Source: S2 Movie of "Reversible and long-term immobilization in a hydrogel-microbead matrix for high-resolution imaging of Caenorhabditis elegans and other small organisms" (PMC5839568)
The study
The authors test a way of holding live, unanaesthetised C. elegans for imaging. Adult worms are placed in a temperature-responsive Pluronic F127 gel (30% w/v, liquid when cold, gel at room temperature) between a glass slide and a coverslip. Polystyrene microbeads act as spacers that set how far the worm is compressed.

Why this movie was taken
It is one of the recordings used to measure movement at the cellular level in different body regions. It shows the mid-region, near the vulva, of an adult Pmyo-3::mito::GFP worm mounted with 30 µm beads. Green is GFP targeted to mitochondria of the body wall muscles. Single panel, 63× fluorescence imaging. The stated interval is 5 s over 30 min; the file has fewer frames than this implies, so some may have been dropped. The printed clock (hours:minutes) runs from 00:00 to 00:30. Scale bar 20 µm.

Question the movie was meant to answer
How much, if at all, do the labelled mitochondrial structures in the mid-body change position between frames and over the whole recording?

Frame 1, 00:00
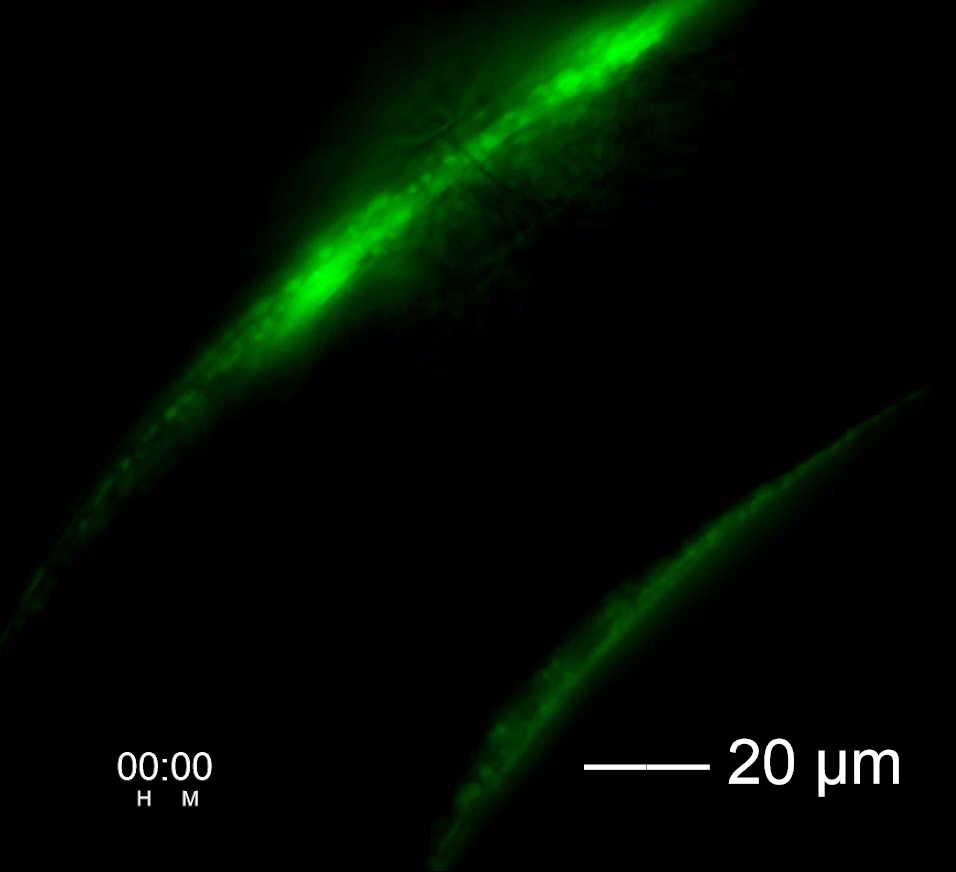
The system is the locomotor muscle of a living, unanaesthetised adult worm. *C. elegans* body wall muscle runs lengthwise in four quadrants beneath the hypodermis and cuticle. Normally, cholinergic motor neurons excite muscle on one side while GABA neurons relax the opposite side, bending the body. Mitochondria in these cells supply ATP for contraction; tagged here with GFP, they also serve as position markers inside the tissue. The gel and the 30 µm gap, narrower than a typical adult body, should leave the muscles alive but with little room to bend or slide. The test is whether the mitochondria hold position despite any remaining contraction, including local egg-laying movements.

At the start, two labelled muscle bands follow the gently curved body about 70 µm apart, probably the dorsal and ventral muscles of a worm lying on its side. Granular and short elongated mitochondria line up along the bands, matching the long axis of the muscle cells. A dark cleft crosses the brighter band and faint fibres fan inward from it; this is probably the vulva with its sex muscles, in which *myo-3* is also known to be active. Out-of-focus light merges mitochondria in the brightest stretches. One frame cannot tell whether the muscle is relaxed, contracting or merely held.

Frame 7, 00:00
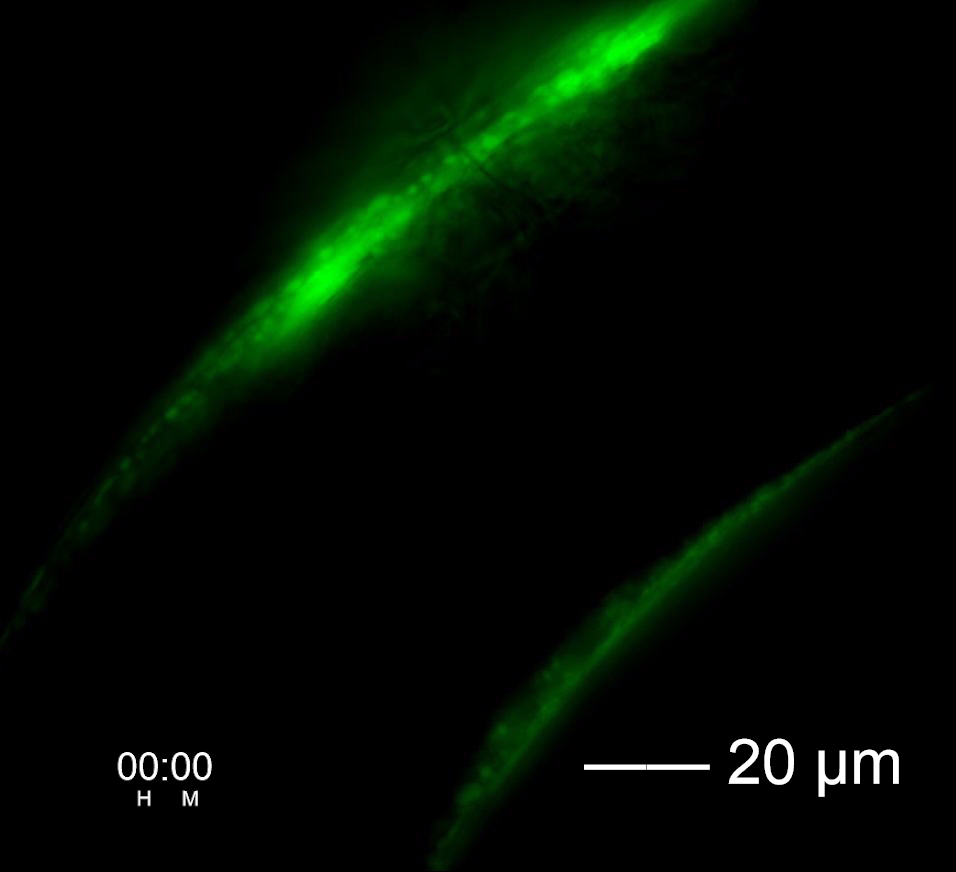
The body wall muscle is held still: neither band bends, shortens or slides visibly over most of this first minute. The same mitochondrial granules, including the beaded row beside the probable vulval cleft, keep their order, spacing and place to about a tenth of a micrometre. The opposite band also stays put, so the body is not rolling or passing a bending wave. Freely crawling worms typically complete a bend every few seconds, and these images span about 50 seconds at roughly 8-second spacing, so locomotor waves should have displaced these bands.

The compression and gel are probably resisting bending, though the muscles may still be generating tension; mitochondrial position cannot separate blocked contraction from reduced motor activity. The cleft and inward fibres show only slight changes in faint texture, with no sustained opening or pull. A brief vulval muscle twitch, known to last around a second or less, could fall between images.

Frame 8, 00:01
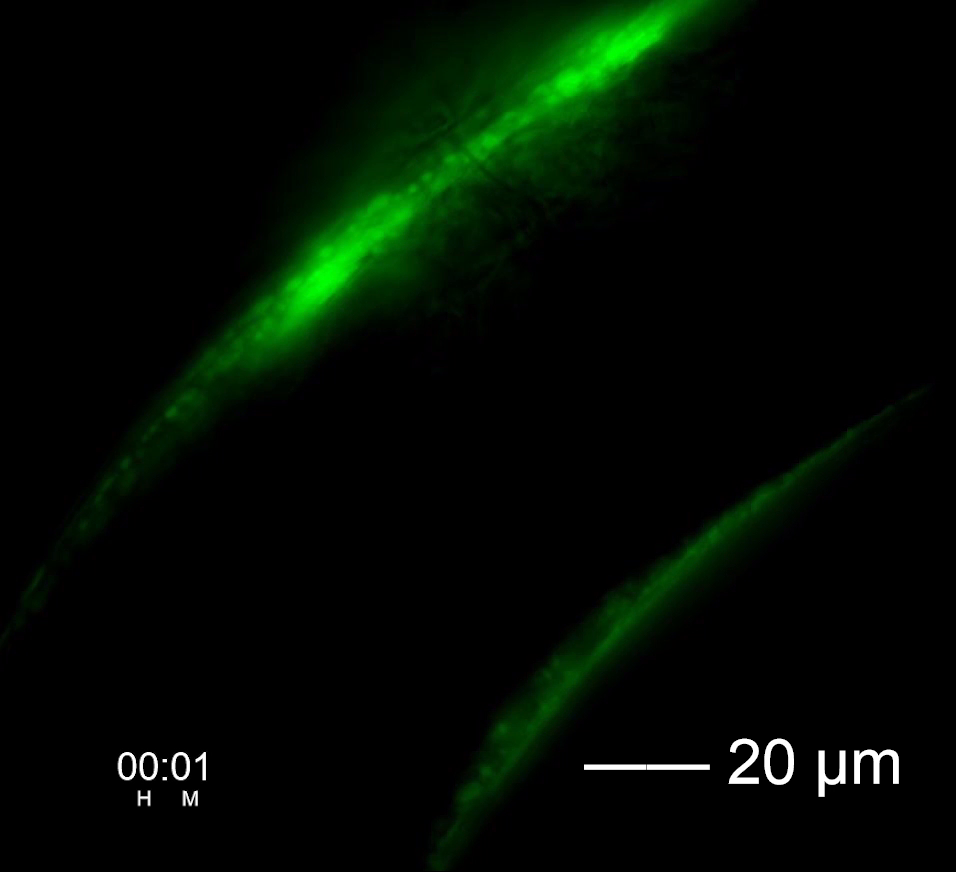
The body wall muscle keeps its position as the clock passes into its first minute. Individual mitochondria in the band opposite the probable vulva can be matched one to one, with shifts no larger than a few tenths of a micrometre, and the beaded row beside the cleft is also unchanged. Because both bands hold their curvature and separation, there is no sign of the worm creeping lengthwise through the gel or of one side shortening while the other stretches.

The unchanged order and spacing of the mitochondria also argue against lasting local contraction, which would draw neighbours together along the muscle. In muscle generally, these organelles are packed tightly around the contractile lattice, so they probably report tissue position rather than their own transport. The faint fibres beside the cleft differ only subtly in texture, which could be slight vulval muscle movement or focus; the cleft itself neither opens nor shifts.

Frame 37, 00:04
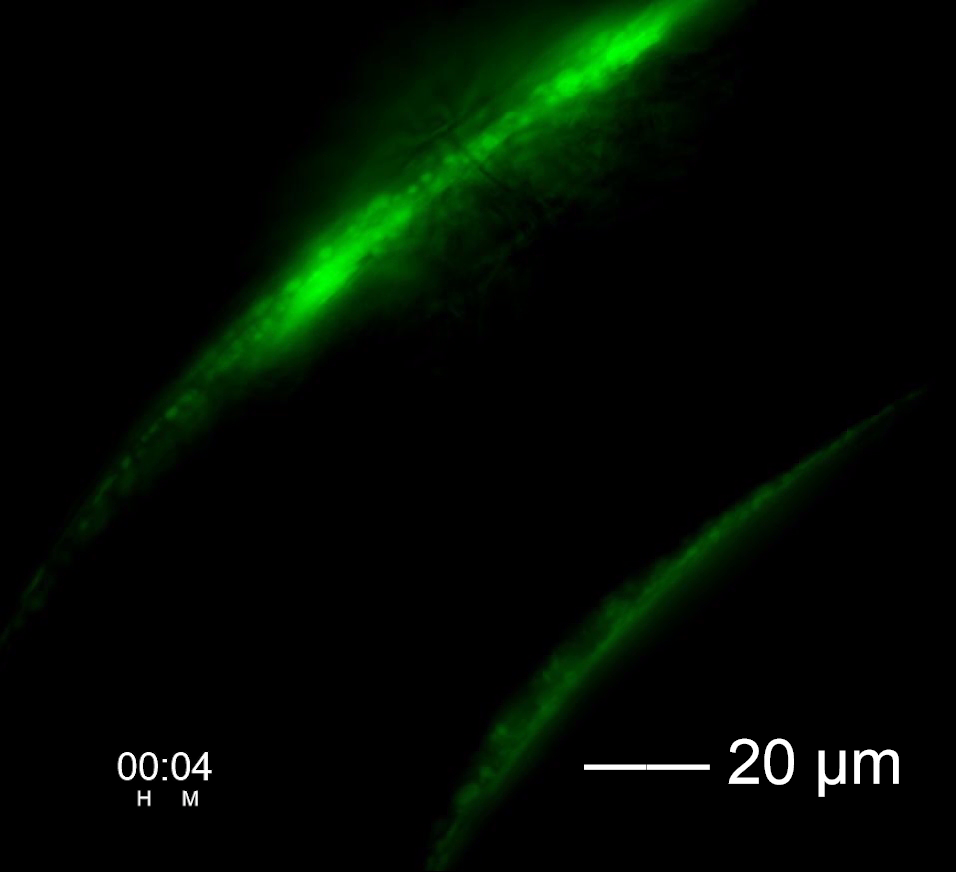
The body wall muscle stays in place over nearly four more minutes, so the hold now outlasts many possible crawling cycles and leaves no slow creep. Mitochondria in the band opposite the probable vulva keep the same neighbours and positions to within a few tenths of a micrometre, and the beaded row beside the cleft does too. Both bands keep their curvature and separation, with no cumulative shortening or roll.

In well-fed worms, the defecation programme contracts posterior and then anterior body wall muscle about once a minute (PMC4657007), so several cycles could fit in this interval. No displacement of that kind appears in this stretch of mid-body, but a contraction that recoils within seconds could fall between images about 8 seconds apart, or the programme could be suppressed by confinement.

The mitochondria show no obvious swelling or fragmentation, although blur limits that test. The cleft stays closed, and its inward fibres show no sustained pull, so nothing suggests egg laying.

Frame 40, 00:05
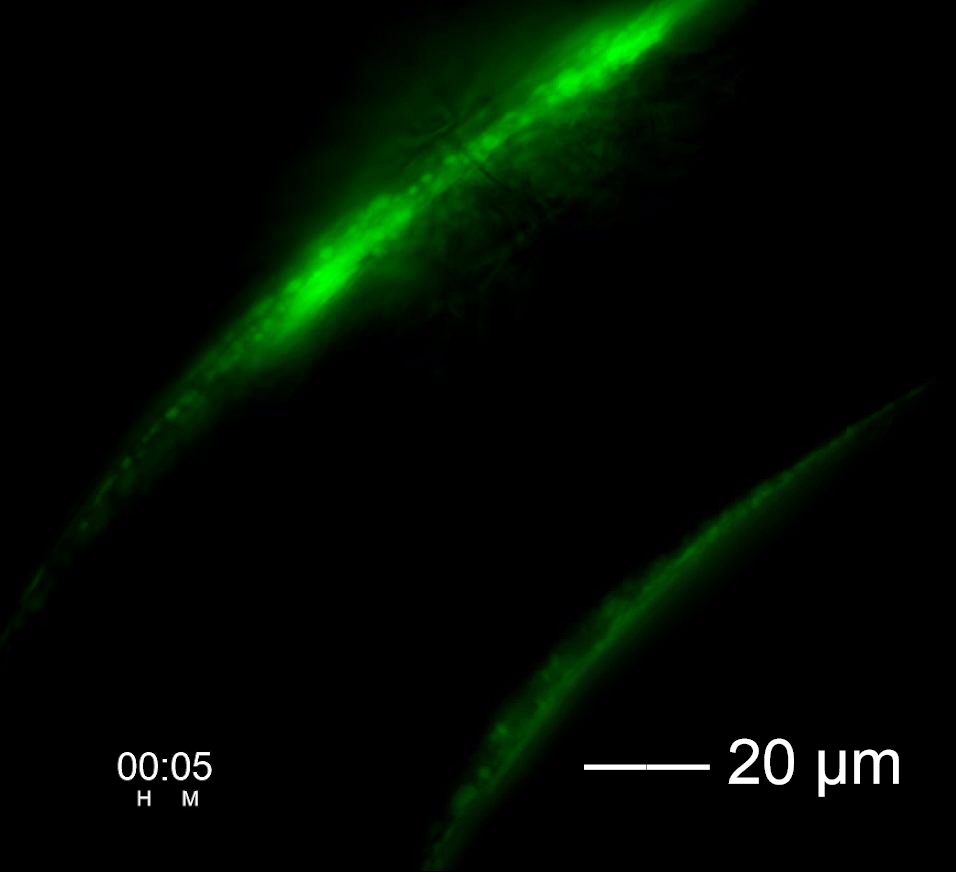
The muscle band opposite the probable vulva makes a small, sudden move as the clock reaches 00:05. Within one or two images, about 8-16 seconds, its middle and thin parts shift toward the body interior by roughly 0.3 µm: the inner margin gains signal and the outer margin loses it. Near the broad end the mitochondria are displaced lengthwise by up to about half a micrometre, while keeping their order. The vulva-side band does not follow in the same direction; if anything it edges inward too, by less than about a tenth of a micrometre. The worm is therefore not sliding as a whole, and the mid-body appears to narrow by well under 1% of its width.

Muscle elsewhere could be pulling on this region, or the gut or gonad could briefly lose volume or pressure. A small change of focal depth across a rounded body would also bring the two flanks closer together, so the cause is open. The cleft stays closed and the beaded row beside it keeps its spacing, so this does not look like egg laying.

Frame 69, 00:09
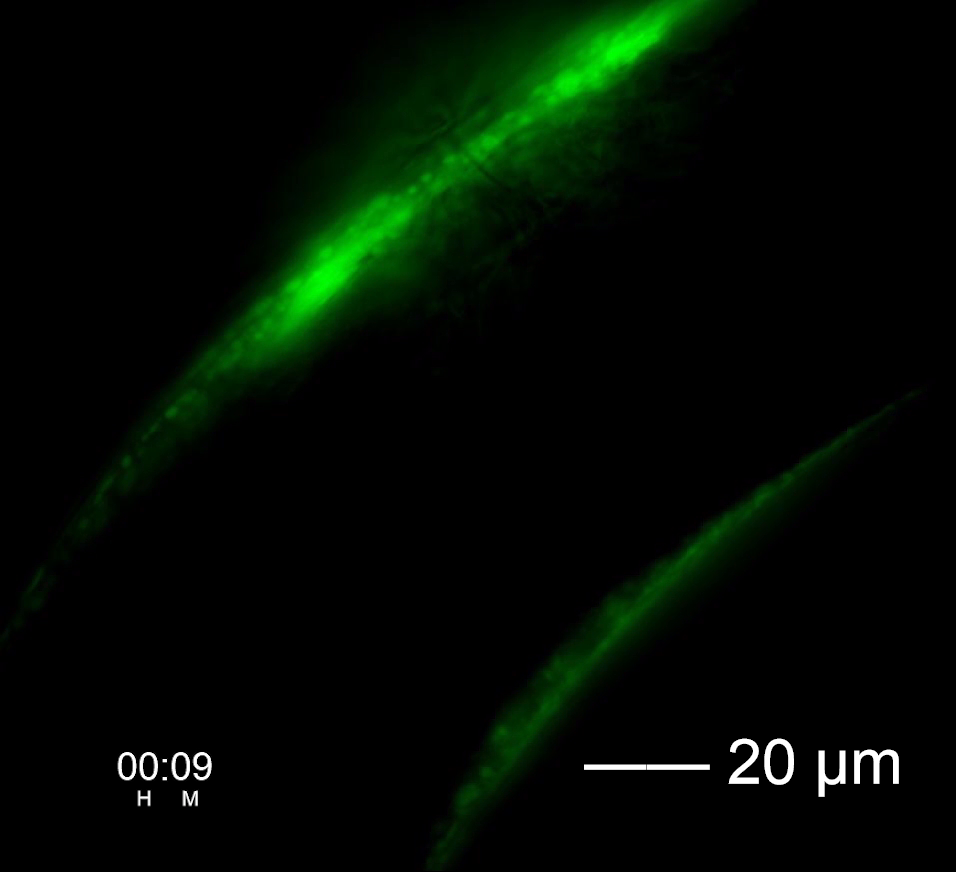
The displaced muscle band relaxes back: the inward shift of the flank opposite the probable vulva is about half gone after a minute and a half, and most of it has reversed by about 00:07. The band then holds within a few tenths of a micrometre for the rest of the interval. A fast move followed by a slow return is unlike a locomotor wave, and much slower than a single muscle twitch. It would suit soft tissue refilling or recoiling after a brief loss of internal pressure, but a focus step followed by slow focal drift would look similar.

Beside the probable vulva the mitochondria keep the same neighbours and spacing, so the response stays strongly one-sided. The defecation programme's body contractions, lasting only seconds, could still have been missed.

The opposite band's thin end is dimmer than at the start, much more so than the rest of the band. Uniform GFP bleaching cannot explain that, so a slight change in the depth of that flank probably contributes. The cleft shows no sustained opening. Muscle position cannot show whether the fibres are relaxed or straining against the mount.

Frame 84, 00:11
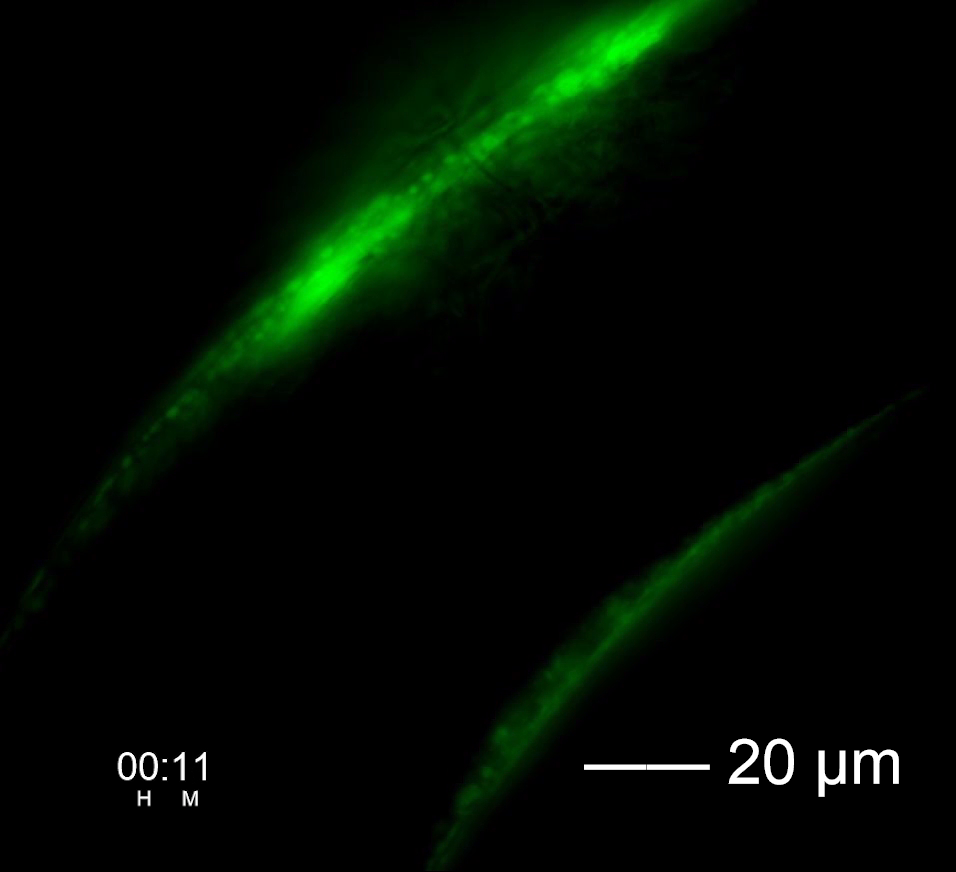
The body wall muscle did not visibly move over these two minutes. Mitochondria in the band opposite the probable vulva return to the same places within a few tenths of a micrometre, including the larger granules near its broad end, and the beaded row beside the cleft keeps its spacing. The small differences in sharpness come and go without direction, which fits focus variation better than tissue creep.

In *C. elegans*, dense bodies and M-lines anchor body wall muscle through the hypodermis to the cuticle. A cuticle held by gel and glass would therefore probably also steady the attached muscle and its mitochondria. The lack of drift suggests that the gel's grip is not loosening and that internal movements, such as gut or gonad contractions, are not leaving the muscle displaced.

The cleft remains closed, with no sustained pull on its inward fibres, although brief twitches could still go unseen.

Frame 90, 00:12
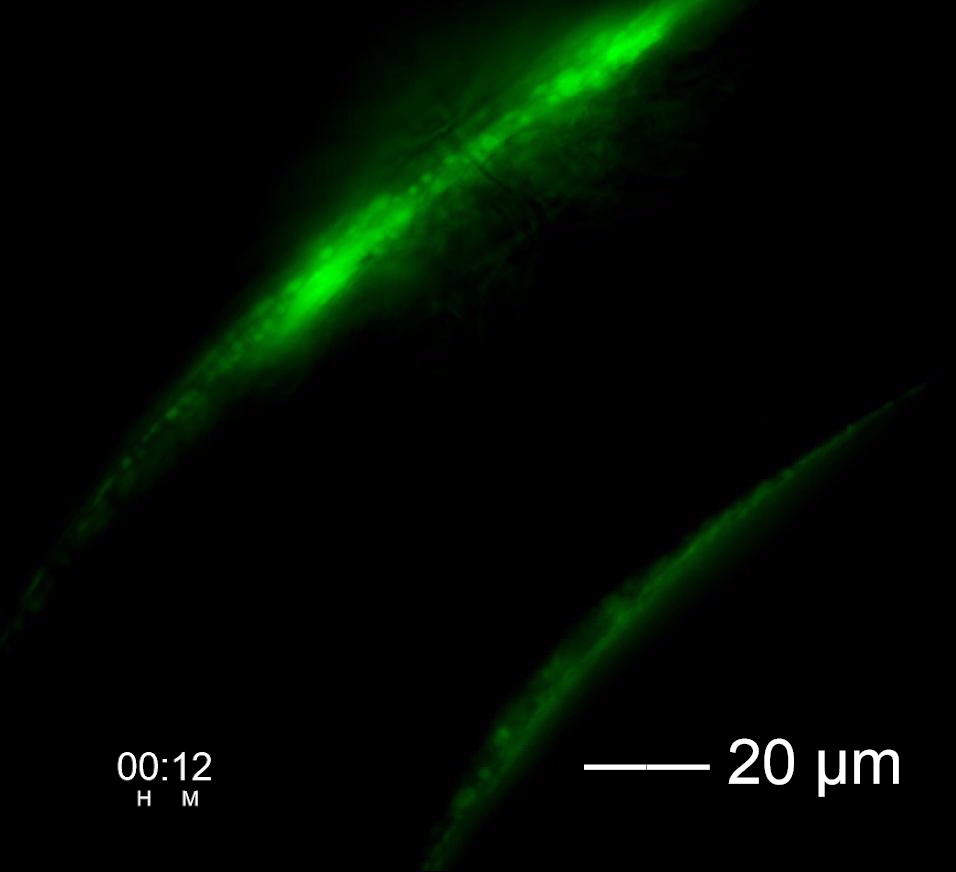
The flank opposite the probable vulva jumps inward again just before 00:12, about six and a half minutes after the first such move. Over one or two images its middle and thin parts shift 0.3-0.4 µm toward the body interior. Lower granules near the broad end are carried lengthwise away from the band's thin end, while the prominent upper granule brightens, so neighbouring mitochondria separate by a few tenths of a micrometre instead of crowding together. The beaded row beside the cleft hardly moves, and the vulva-side band as a whole shifts only slightly, toward the interior. The worm is again not sliding, and the mid-body narrows slightly.

A repeat of the same move argues against one-off settling under compression. Local shortening of this muscle fits poorly, because the granules move apart. A brief contraction elsewhere in the body, or a change in gut or gonad volume pressing less on this flank, would fit better. A focus step that affects the thin flank more than the thicker one remains possible.

Images are about 8 s apart, so second-long defecation or vulval twitches could still be missed. The cleft shows no sustained opening.

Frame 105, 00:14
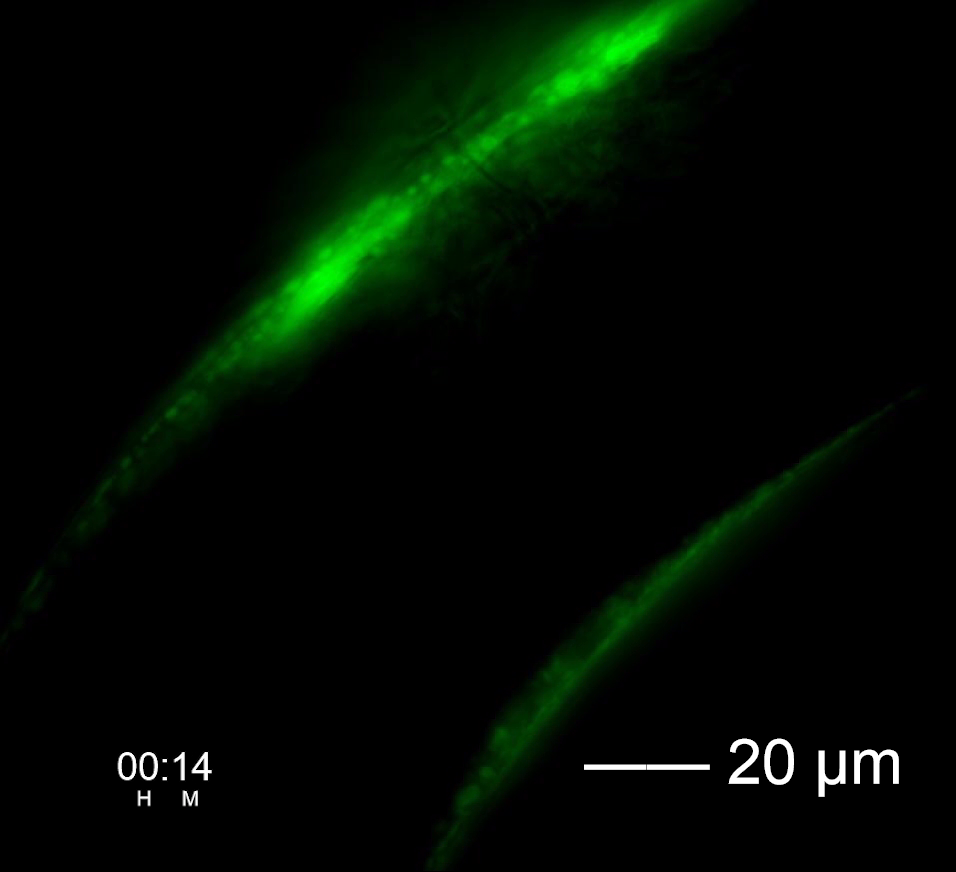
The muscle opposite the probable vulva returns slowly toward its earlier place over these two minutes. Its inward shift is about halved after two minutes, the inner margin regains signal, and by 00:14 the lower granules near the broad end have come back most of the way along the band. The separated granules also close up again to about 6.8 µm. Two episodes have now followed the same course, a move completed within about 16 seconds and a return lasting one to two minutes, so this is a repeatable reversible displacement, not creep.

The band's thin end regains some brightness as the flank returns. Its dimming therefore follows the position or depth of the flank at least in part, since bleached GFP would not recover in step with tissue movement. The beaded row beside the cleft keeps its place throughout, and the cleft remains closed in these views. Nearly halfway through the recording the mount shows no sign of loosening, although single twitches between images remain untested.

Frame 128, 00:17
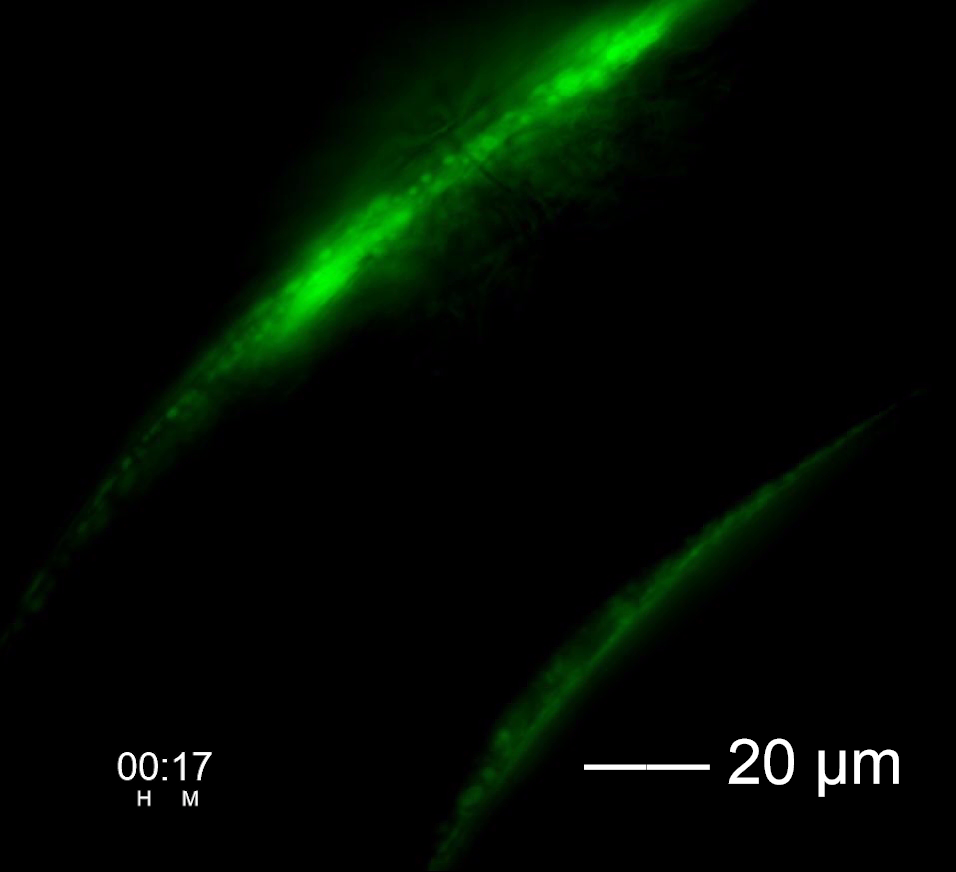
The body wall muscle remains held past the halfway point, with no bend, slide or lasting shortening over about three minutes and no further sudden inward move. Beside the probable vulva the mitochondria keep the same places and neighbours to within about a tenth of a micrometre. The middle of the opposite band continues to ease outward by another one or two tenths of a micrometre, extending its slow return, and its thin tip holds about the same brightness.

The vulval cleft shows no sustained opening. This need not mean that compression has silenced the egg-laying circuit: in well-fed, freely moving adults, active states of about two minutes recur roughly every 20 minutes (PMC5142809), so 17 minutes could fall within a normal pause. An unlabelled egg would also be hard to see here, and single vulval twitches could fall between images.

